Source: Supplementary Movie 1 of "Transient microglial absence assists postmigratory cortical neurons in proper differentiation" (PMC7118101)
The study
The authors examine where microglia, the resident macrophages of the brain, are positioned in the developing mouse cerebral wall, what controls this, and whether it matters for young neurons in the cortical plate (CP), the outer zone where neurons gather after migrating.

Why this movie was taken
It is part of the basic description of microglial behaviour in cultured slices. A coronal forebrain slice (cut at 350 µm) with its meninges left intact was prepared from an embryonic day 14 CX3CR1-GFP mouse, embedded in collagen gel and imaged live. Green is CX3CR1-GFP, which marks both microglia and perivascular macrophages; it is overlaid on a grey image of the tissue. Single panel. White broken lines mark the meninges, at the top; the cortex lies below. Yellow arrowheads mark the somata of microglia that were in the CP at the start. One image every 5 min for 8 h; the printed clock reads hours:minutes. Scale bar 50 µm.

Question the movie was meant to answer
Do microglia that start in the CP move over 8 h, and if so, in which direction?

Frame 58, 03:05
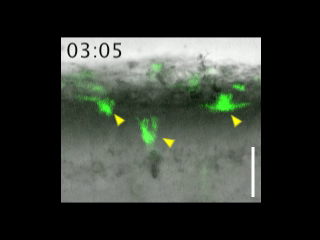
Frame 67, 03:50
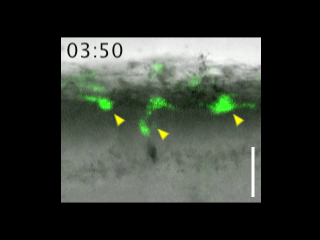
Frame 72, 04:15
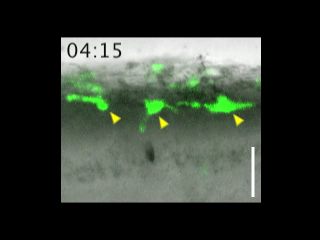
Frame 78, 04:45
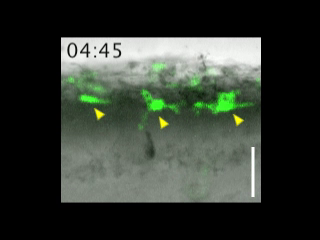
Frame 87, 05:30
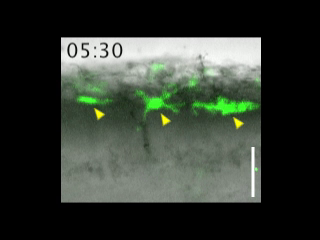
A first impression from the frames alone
A resident microglia shifts its body away just after a newcomer enters the row, evening out the spacing. Seen: the resident's bright body keeps nearly the same position along the surface from about 01:10 to 04:00. The newcomer compacts in the layer by 04:10-04:15, and from 04:15 to 04:50 the resident's bright body moves into its arm on the far side, by roughly 12-16 µm. Soma spacing on that side rises from about 50 to about 65 µm, close to the roughly 70 µm already present on the other side, where the T-shaped cell does not retreat. Established: mature microglia occupy largely separate territories. Inference: embryonic microglia may already adjust position by mutual avoidance as they fill the subpial layer. Caveat: the far-side arm existed hours earlier and the centre of the whole cell shifts little.

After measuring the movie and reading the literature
Settled brain immune cell slides sideways once
In one slice, one of two settled brain immune cells slid its body about 15 micrometres into its own arm shortly after a third cell settled beside it, with no visible touch between them, and a single event cannot tell avoidance from coincidence.

First, what is missing: there is one arrival, so no shuffled control, ablation or repeat can separate cause from coincidence here.

The movie asks whether microglia starting in the cortical plate move toward the meninges, and they do. The candidate concerns what follows, when a third cell joins two already settled there.

The movement is real. One pixel is about one micrometre and the tissue does not drift. The left resident's body holds at x = 104.2 ± 1.6 for nearly three hours, then moves to 88.8 ± 1.8 between 04:15 and 04:45, about 15 µm away from the newcomer. Its edges follow by 6-8 µm, and the arm's share of GFP rises to about 0.65. This is the largest excursion of this cell since 01:00. Spacing goes from about 51 to 66 µm, beside about 70 µm on the other side. The cell also dims, so some movement in depth is possible.

The meaning is insecure. The receiving arm existed by about 01:30, and pulling the body into an extended arm is how these cells travel. A gap of about 26 µm remains to the newcomer just before the shift, even at a low threshold. The other neighbour, the T-shaped cell, holds its place while its arm and the newcomer's process meet or nearly meet; so 1 of 2 neighbours moved. Part of that arm was there earlier, so I do not claim it grew in response. The newcomer's tips had reached the row's depth at 02:15 and 03:45 without effect. When it later reaches close, the resident drifts 4-7 µm back toward it, bringing spacing to about 59 µm.

My first version understated the other movies. In Movie 6 wild type, the first cell moves about 9 µm away as a second arrives some 80 µm off, but only back to where it mostly was an hour before. In Movie 4 the left resident moves about 5-8 µm away during an approach, within its earlier wander, while the resident nearest the approaching cell stays. Neither is a clear repeat; neither excludes avoidance.

Fig. 1c shows these cells, with the displacement visible between 4 and 6 h. The paper plots distance from the meninges only, and the passages read say nothing on lateral spacing. I did not view the Supplementary Fig. 2 page or Figs. 2-10. Contact repulsion of microglia is known in postnatal mouse retina and reported in zebrafish. What is left as new is one unreplicated embryonic instance.

I put coincidence of ordinary translocation at 60% and avoidance at 22%.

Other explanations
(1) Avoidance or spacing adjustment, the first reader's inference (about 22%; 1 of 2 neighbours in 1 movie). FOR: timing, direction, 51 to 66 µm spacing against about 70 µm on the other side; same-sign smaller movements in Movies 6 and 4. AGAINST: no visible contact; T-shaped cell holds position (223.3 to 225.5, later 221) while its near-side arm and the newcomer's process meet or nearly meet from 04:15 (merged run 141-255 at low threshold; 4 px gap at the higher one); partial return. Caution on that bridge: part of the T-cell arm was already detectable at x 185-200 from 03:15, and both it and the resident brighten at 04:10-04:15, so it is not purely new growth. Faint filopodia or a soluble cue across the 26 µm gap are not excluded. (2) Attraction to something on the far side, including a cell beyond the crop edge at x 61 (about 12%). FOR: the arm end reaches x 66 at 04:15 and GFP above it rises then. AGAINST: that rise is at least partly a field-wide brightness jump. (3) Movement in depth or flattening as the whole cause (about 6%). FOR: flux loss and loss of saturated pixels. AGAINST: both edges and the arm/body share shift together. (4) Stage drift: excluded. (5) Push by the dark GFP-negative body: the darkest spot is still at x 149, y 153 at 05:15, after the shift; rejected.

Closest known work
Nearest opened: PMC8608893 (passages read): P5 mouse retina organ culture with a model; concludes direct contact repulsion generates regular microglial spacing. Same: spacing by mutual repulsion. Differs: postnatal retina, and contact, whereas none is visible here. PMC8430210 (review, passages read): reports from Green et al. 2019 that touching microglia both move away; here one cell moves. PMC6402705 (that paper, passages read): zebrafish root injury, contact-dependent repulsion with macrophages. PMC8341987 (passages read): adult mouse cortex; microglia keep territories, shift by up to some tens of µm over days, and regain even spacing after depletion. PMC12157663 (abstract only): CD72 and tiling in vitro. PMC8732885 (abstract only): review of embryonic microglia. Left as new: only one unreplicated instance of a lateral body shift in the embryonic subpial layer near the time of a neighbour's arrival. No print report was found in the nine searches made.

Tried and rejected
Drift and spliced frames: rejected. Brightness redistribution within a fixed outline: both edges shift 6-8 µm, less than the body's 15 µm, so redistribution into the arm contributes but is not all. Contact before retreat: not found at two thresholds; the same test finds a later resident/newcomer merge (06:45, low threshold) and the newcomer/T-cell bridge. Push by the dark body: too late. Repeat elsewhere: no clear repeat in Movies 6 and 4, though both show smaller same-sign movements inside earlier wander. A time-shuffled test was not possible with one arrival.

